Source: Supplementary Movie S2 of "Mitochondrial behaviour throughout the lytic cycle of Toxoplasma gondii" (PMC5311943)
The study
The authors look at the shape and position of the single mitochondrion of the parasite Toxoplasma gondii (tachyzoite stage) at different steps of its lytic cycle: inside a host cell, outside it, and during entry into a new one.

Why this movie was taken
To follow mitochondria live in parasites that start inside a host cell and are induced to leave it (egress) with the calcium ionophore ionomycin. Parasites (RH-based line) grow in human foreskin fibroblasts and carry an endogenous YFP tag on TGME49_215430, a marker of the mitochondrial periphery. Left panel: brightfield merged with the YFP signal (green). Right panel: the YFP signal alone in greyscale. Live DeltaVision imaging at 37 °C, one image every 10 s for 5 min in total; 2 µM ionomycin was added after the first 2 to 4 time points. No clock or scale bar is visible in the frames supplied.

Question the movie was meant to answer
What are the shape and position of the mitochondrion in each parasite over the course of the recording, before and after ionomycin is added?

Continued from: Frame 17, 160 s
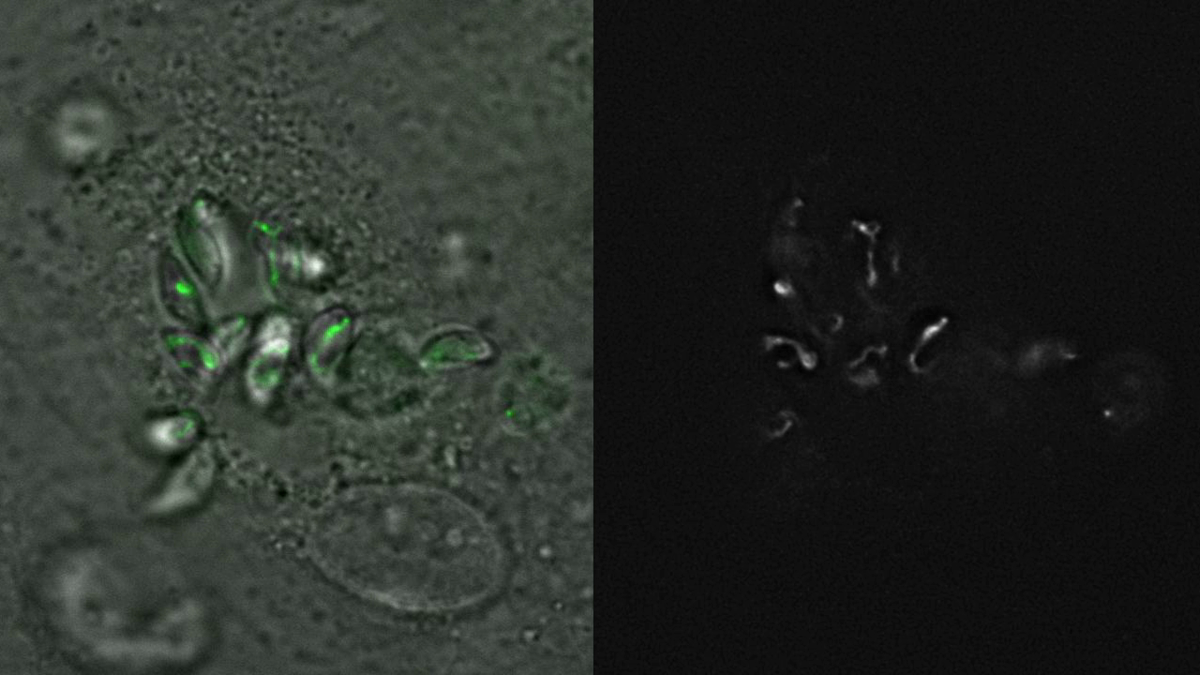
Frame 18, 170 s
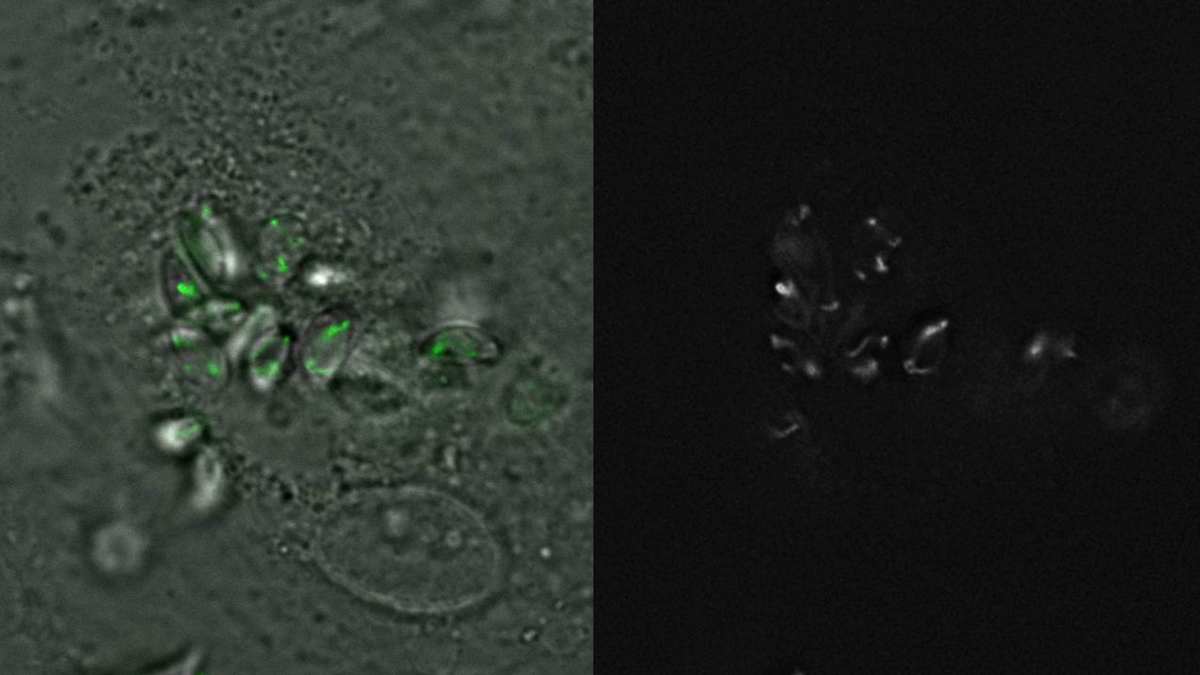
The tachyzoites are still active but mostly pivoting and rolling in place, with no clear new escape. Below the group, the outer parasite has swung about its inner end and foreshortened, while its neighbour stays tipped up. This suits parasites attached at one end, though passive movement could contribute. In the upper group, the smooth gap has closed as parasites resettle, and the bright body beside it has slid slightly outward, still too defocused to say whether it is leaving.

The mitochondria again look like lassos seen from changing angles. The flank parasite's strand and tail open into an elongated, nearly closed loop. The thick hook at the group's edge breaks back into spots, and the long upper strand gives way to spots around an oval cell's rim, probably the same parasite rolled over. Outside, the crescent has a brighter inner patch and a separate end spot, so signal still spans the cell. The first escapee has lost its spot, leaving only haze, so that spot was poor evidence of collapse.

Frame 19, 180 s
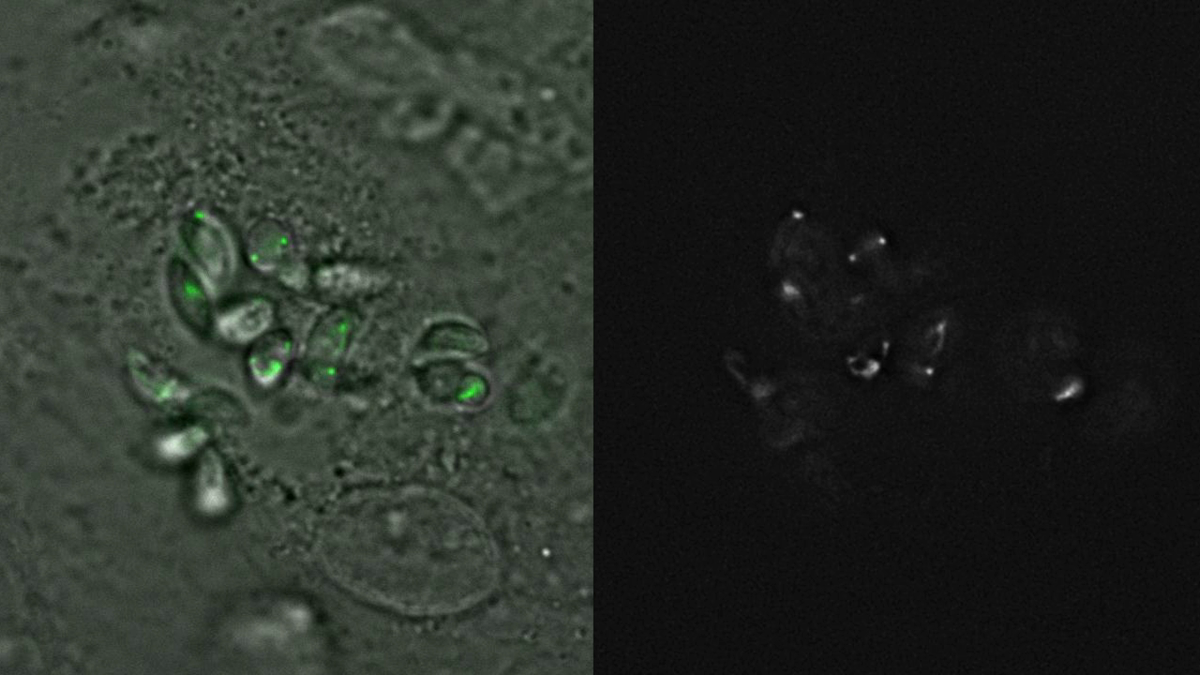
Egress has picked up again, with more parasites leaving their places on two sides. Two crescent-shaped tachyzoites now lie in the gap between the group and the pair below it, while the oval parasite with spots at the group's edge is missing. One of the two is probably that cell, and the other may be a central neighbour or have come from another plane. Beyond the flank parasite, the slender tachyzoite has gone and a new body lies against the crescent. It may have glided there, most of a cell length in 10 s, but a dark, defocused patch with faint YFP already lay under the crescent at 170 s, so the new body may instead have settled into focus there. The pair below and the first escapee keep their positions.

The outer new crescent carries a thin edge strand running into a patch near its inner end, so its mitochondrion still spans much of the cell. Its neighbour shows only haze. The body beside the crescent has a short, thick strand in a rounded end, which could be a retracted organelle or a tilted loop. In the group, the central mitochondrion forms a cup and the flank loop dims to a side strand and an end spot, most likely through rolling or focus change.

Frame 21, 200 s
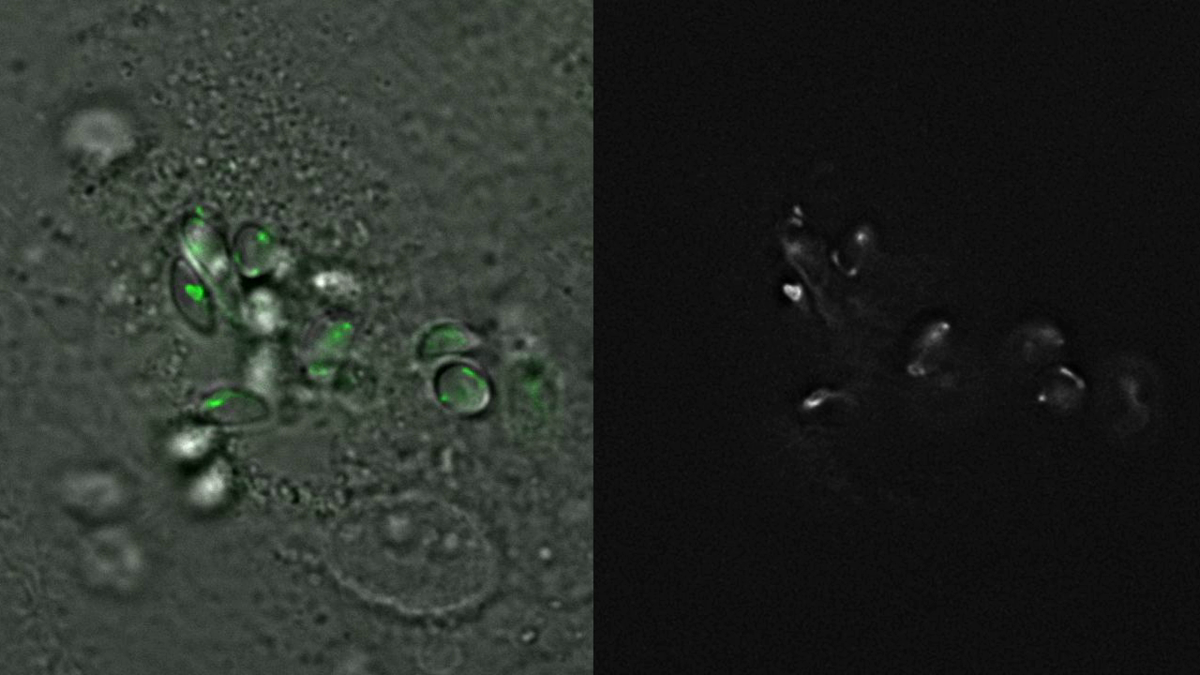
Egress continues as tachyzoites empty the space between the group and those already below it. By 190 s the outer new crescent has given way to an elongated, defocused body slanting across that gap, and by 200 s that body and the parasite with the cup-shaped mitochondrion are gone from their places. An upright, blurred body now stands nearby. It may be one of them tipped up or gliding out of plane, but its identity is uncertain.

The body beside the outer crescent answers a question from 180 s: its thick strand opens into a hooked ring and then a peripheral arc with an opposite spot, so a tilted lasso is likelier than retraction. The inner new crescent, hazy before, now shows a thick segment continuing along its edge, and the first escapee regains a faint, branched strand. An upper-group parasite keeps a compact central knob despite its sharp outline. That could be local retraction or part of a lasso crossing this plane.

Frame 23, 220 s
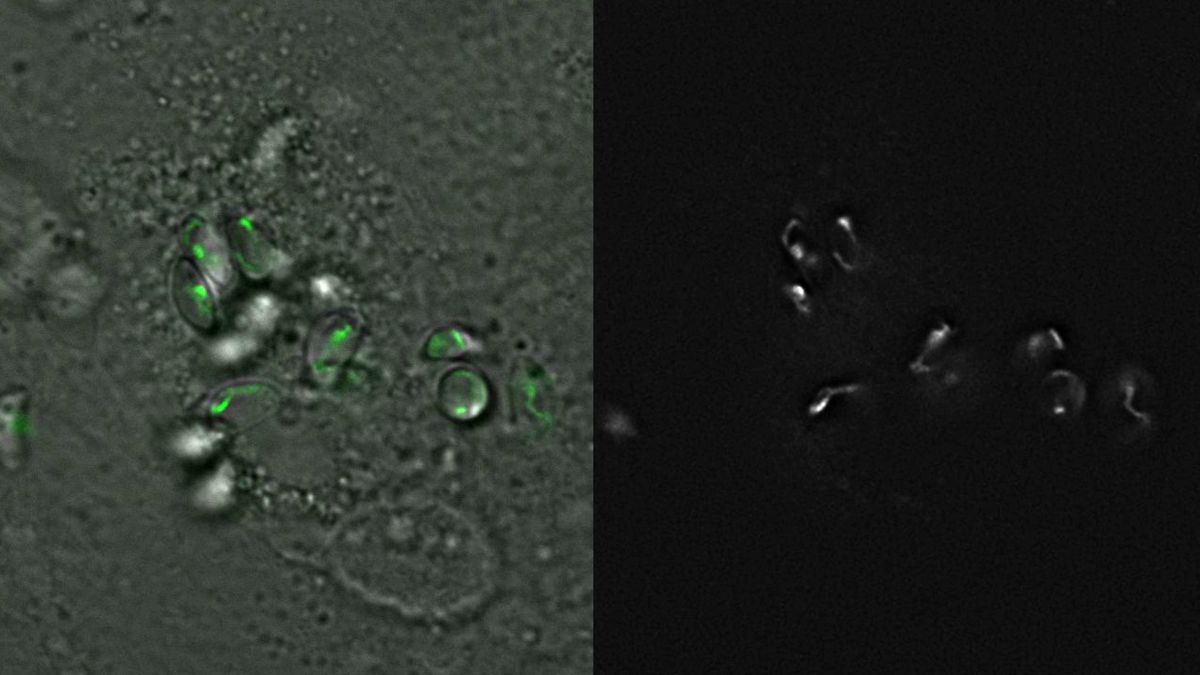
Escape from the group has paused: most tachyzoites hold their places and turn. Two upright, defocused bodies in the middle keep changing: one looks ring-like at 210 s, and by 220 s both lie aslant, consistent with calcium-driven twirling or tilting. A blurred body with YFP appears some two to three cell lengths away at 220 s, probably a tachyzoite from this vacuole or another. Other blurred bodies come and go without readable YFP and could be drifting. The probable host nucleus now has a wrinkled outline and about a quarter less area than at 160 s, as it might in a permeabilised host cell, though ionomycin could also act on the host.

The mitochondria remain elongated, but not all as loops. The upper-group parasite with a compact knob keeps it at 210 s, and by 220 s the knob has a tail along the cell. That argues against total collapse, not against retraction, because a mass with a tail is the 'sperm-like' form reported immediately after egress (PMC7018656). Its neighbours resolve from spots and partial arcs into longer peripheral arcs. Outside, the inner crescent's knob runs into a long edge strand, again either sperm-like or a lasso seen from the side, and the first escapee shows a wavy strand along much of its length, nearly two minutes after exit. Several sharpen together, so focus contributes, but widespread early collapse looks unlikely.

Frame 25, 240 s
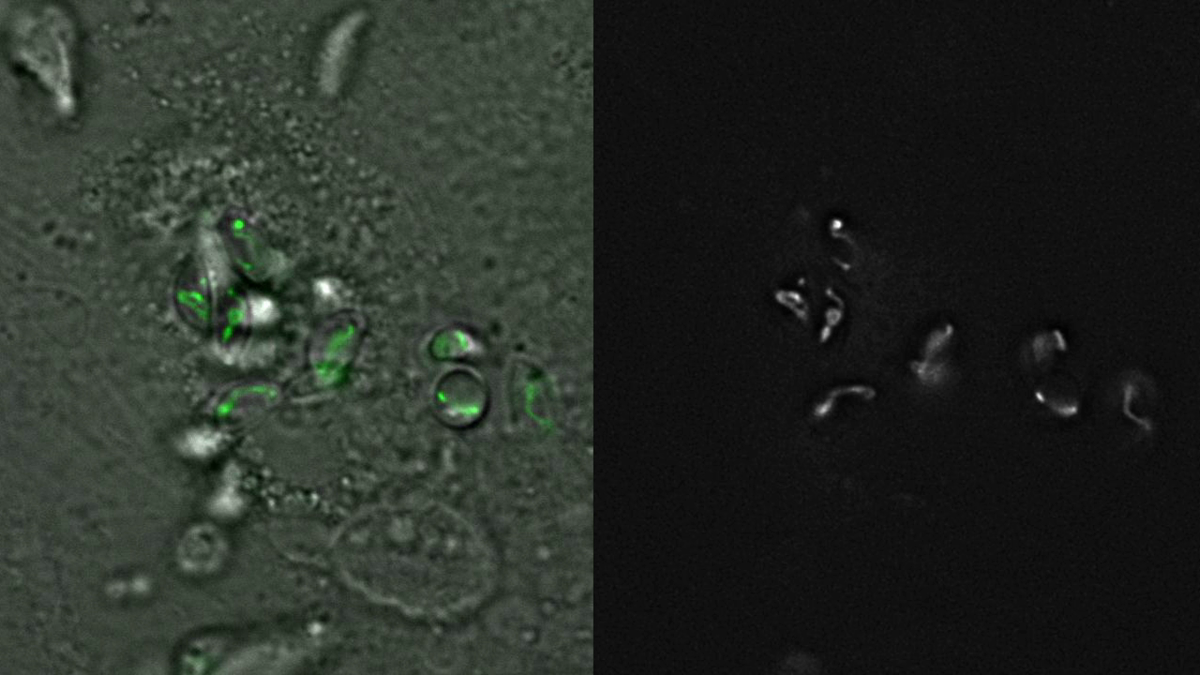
Parasite motility resumes inside the group: one upper tachyzoite slides down its neighbour's flank in two steps, together about a cell length in 20 s, instead of turning on the spot. That is modest for gliding and could include pushing by other cells. Farther out, a crescent-shaped body travels away from the group between 230 and 240 s, probably a tachyzoite, though its YFP is unreadable. The distant YFP-bearing body from 220 s may also be gliding past, since similar blurred bodies appear successively farther along, but drift remains possible.

The sliding parasite's knob and arc become a beaded strand with a small ring, so its mitochondrion remains extended. Its neighbour's compact knob opens into a small, folded loop. It is therefore not a solid mass, although it spans only part of the cell in this plane and partial retraction remains possible. Outside, the inner crescent and first escapee keep long strands, the latter more than two minutes after exit, while a rounded, probably end-on parasite shows a rim arc.

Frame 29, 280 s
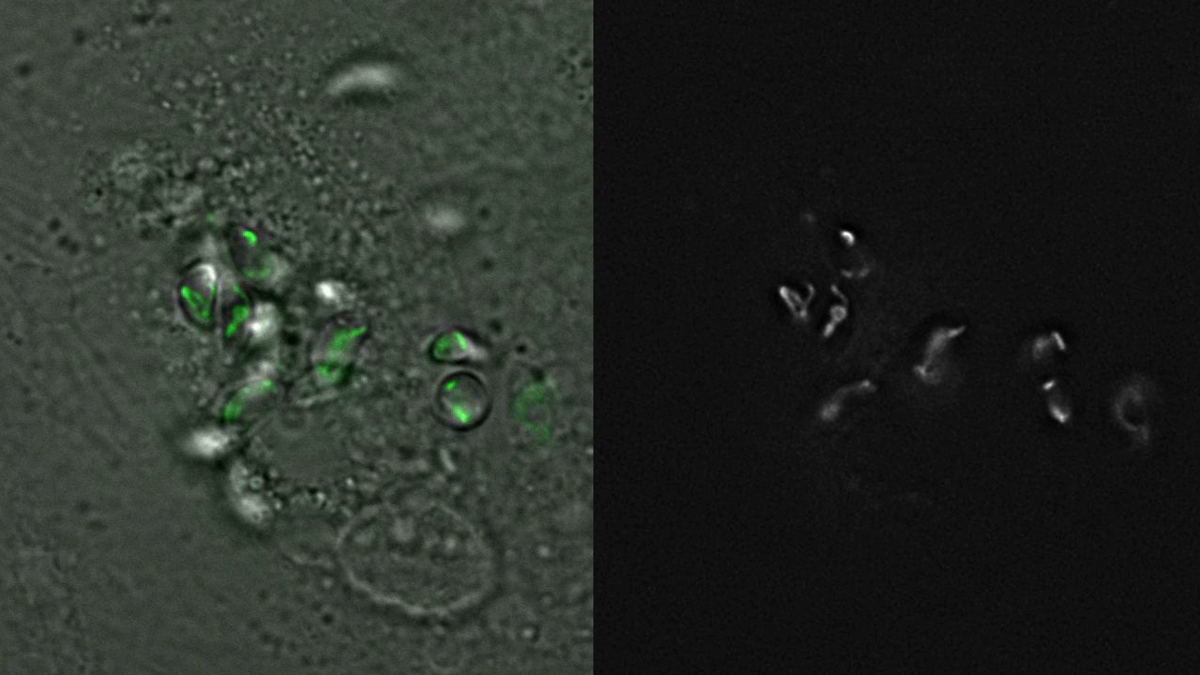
The tachyzoites have largely settled. None clearly leaves the group, and those in focus hold their positions for 40 s. The burst of calcium-driven gliding may be running down, or these may be pausing between bouts. Motility has not stopped everywhere: a defocused body below the upper parasites swings from lying crosswise to slanting upright, and the distant crescent turns by more than half a right angle by 260 s, then barely moves, though drift could contribute.

With the cells still, their mitochondria also hardly change, so much of the earlier reshaping was probably rotation. The shapes that persist are no longer mostly lassos in this plane: the recently slid parasite keeps its ring and tail, its neighbour keeps a folded loop over part of the cell, and the inner crescent keeps a bulky end with a thinner strand. These could be early, sperm-like retraction. A ring alone is weak evidence, since untreated lassos in this study also carry small rings and folds, and one plane can hide the rest of a loop. The upper knob spreads into a cap at one end, with faint signal toward the other, while the rounded parasite's rim arc becomes a spot and short strand along one side, probably after a small roll. The first escapee's strand opens into a loop with a tail by 260 s, then fades into a ring-like haze, as defocus would produce, so collapse remains unsupported.

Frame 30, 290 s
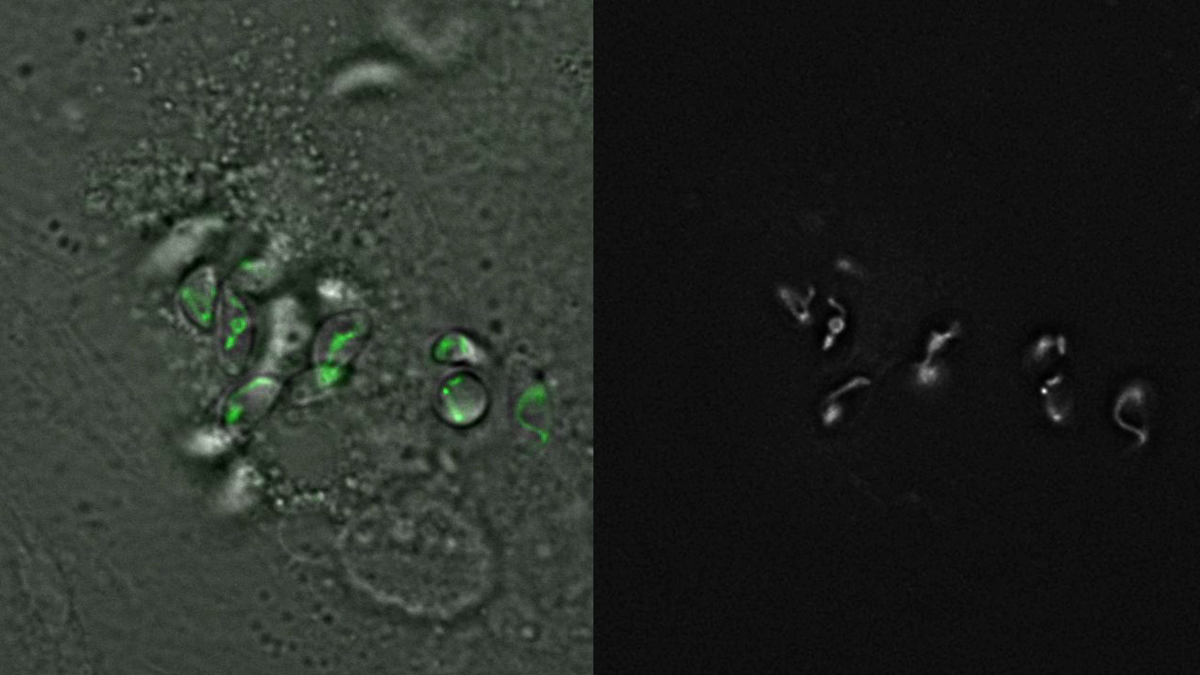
The lull was a pause, not the end of motility: at least one upper tachyzoite is moving again while its neighbours stay anchored. The parasite with the mitochondrial cap has left its place. A foreshortened cell with a faint short strand now lies slightly nearer the parasites with the ring and the folded loop, and a defocused, elongated body lies just beyond the folded-loop parasite, on its outer side. Either could be the missing cell, tilted or gliding out of plane. The slanted, defocused body in the middle now lies at full length, probably after tipping.

In the first escapee, the hazy ring sharpens into a long, curved strand with a trailing tail, about three minutes after exit. The haze was therefore defocus, and this mitochondrion is still extended, though an opened lasso or a sperm-like form cannot be excluded. The recently slid parasite keeps its small ring and strands, which stop short of one end of the cell, so local remodelling remains possible. The folded loop only dims. Overall, exit has not brought rapid, general collapse into a single mass.

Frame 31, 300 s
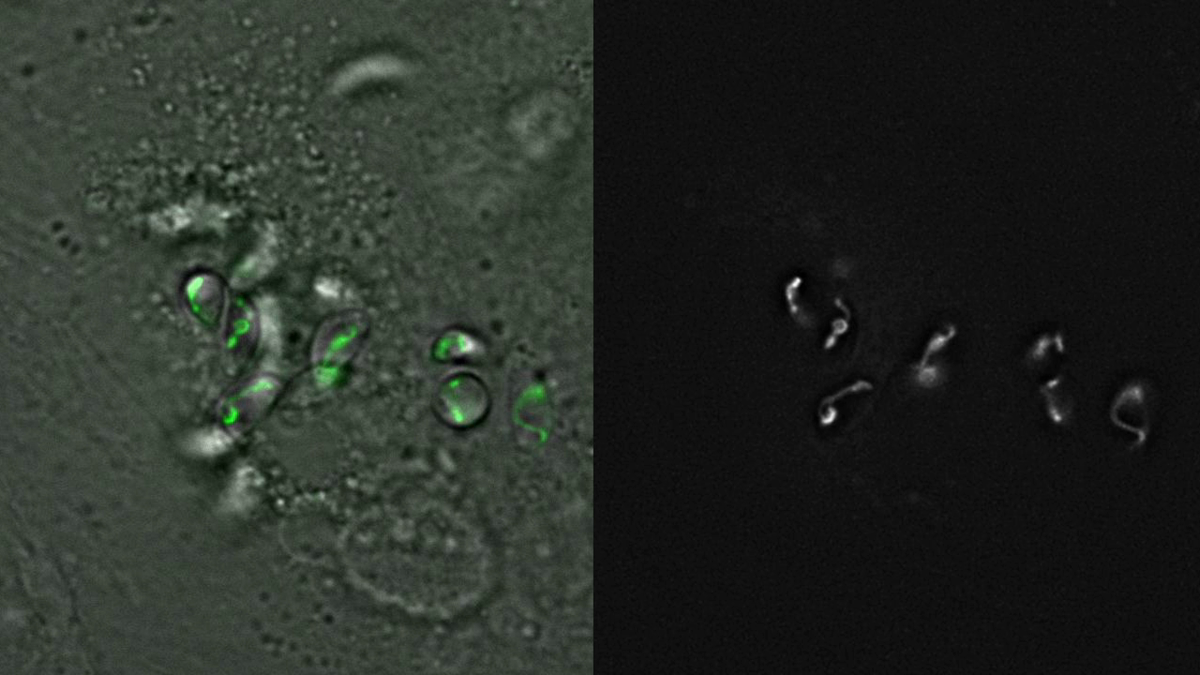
At the end of the recording some tachyzoites are still pivoting, while most cells in focus stay put. The parasite that carried the folded loop has turned into a teardrop, its narrow end toward the ring-bearing neighbour. The foreshortened cell above them has become a slanted, defocused body with weak YFP, probably tipping out of plane. The elongated body beyond the folded-loop parasite has become a ragged patch farther out, so it may be gliding away, though its identity is unknown.

The folded loop changes from a V to a thick edge strand tapering toward the narrow end, most likely one organelle seen after a roll, so it was longer than it looked. In the inner crescent outside the group, the blurred knob resolves into a small hook near its edge strand, so that knob was not a solid mass. The ring and the first escapee's curved strand persist.

About three minutes after the first exit, most readable mitochondria remain extended, so induced egress does not require prompt, complete collapse. Yet no clear, complete peripheral lasso remains in this plane, and several organelles have a bulky part with a tail. In other work, retraction to this sperm-like form follows egress immediately and full collapse takes longer outside the host (PMC7018656). The shapes here would fit a first step along that path, but a single plane cannot prove it.

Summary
Toxoplasma tachyzoites divide inside a vacuole, and a rise in their calcium is known to trigger microneme secretion, perforin release and actomyosin gliding, freeing them from the host. Here the parasites stayed packed and nearly still until about 70 s. Ionomycin was due at 10–30 s, but the medium was visibly disturbed at 40–60 s, so the true delay is between about 40 and 100 s. The parasites began twisting and sliding at 80–100 s. The first escapee was confirmed outside at 110 s, as the group loosened and the host cytoplasm became granular, probably through membrane permeabilisation. Others left in several directions in bursts, notably at 130, 150 and 180–200 s, with pivoting in between. By 250–280 s most had slowed, although some moved again at 290–300 s.

The mitochondria began as peripheral loops and arcs. Until 40 s they changed no faster than in an untreated pair filmed at the same interval. Once parasites moved, their profiles changed every 10 s, mostly reversibly, as expected for lassos seen from rotating cells. Late in the movie most readable organelles were still elongated, but several were open curves, small rings with tails, or a bulky end with a tail.

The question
Partly answered. Before egress, the mitochondria are mainly lassos beneath the cell edge (0 s). Partial peripheral loops persist in moving parasites (110 and 160 s), and the first escapee still has a long strand at 220 s and a curved strand with a tail at 300 s. Prompt, general collapse into one mass is therefore unlikely.

Clear, complete loops are nevertheless missing from this plane at 300 s, whereas the untreated pair keeps lassos that open and close again. A knob or ring with a tail resembles the sperm-like form, which other work reports immediately after egress, with complete collapse only on longer exposure (PMC7018656). Some parasites may thus be at that intermediate stage, so "extended" does not mean "unchanged". Untreated lassos also carry small rings, however. One focal plane, cell rotation and lost identities prevent a shape assignment for every parasite, and there is no vehicle control for drug addition and egress.

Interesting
1. The probable host nucleus shrinks: its projected area falls by about a quarter from 160 to 220 s and about a third by 300 s, while its smooth outline becomes wrinkled. Loss of host ionic balance could condense it, or ionomycin could act on the host directly. The change is clear, its cause uncertain. Compare perforin (PLP1)-deficient parasites and uninfected treated cells, using a nuclear marker and a dye that enters permeabilised cells.

2. Parasites sharing one vacuole respond unequally: one leaves by 110 s, while the parasite that bulged from the same flank stays nearly in place to 300 s. They may differ in calcium response, attachment or obstruction by neighbours. I am confident of the asynchrony, not its cause. Image a calcium reporter with cell tracking.

3. A ring with a tail and a knob with a tail persist in parasites that have stopped moving (250–280 s), so rotation cannot be creating them there. They could be early detachment from the pellicle. In other work the gliding motor myosin A is needed for the lasso and binds the tether protein LMF1, an interaction not detected in extracellular parasites (PMC11486366), so switching on motility might loosen the tether; this movie does not test that. Confidence is low. Another parasite stays round from 220 to 300 s and could be swollen or simply end-on. Fast volumetric imaging with a pellicle marker, for longer and with vehicle controls, would separate shape change from orientation.

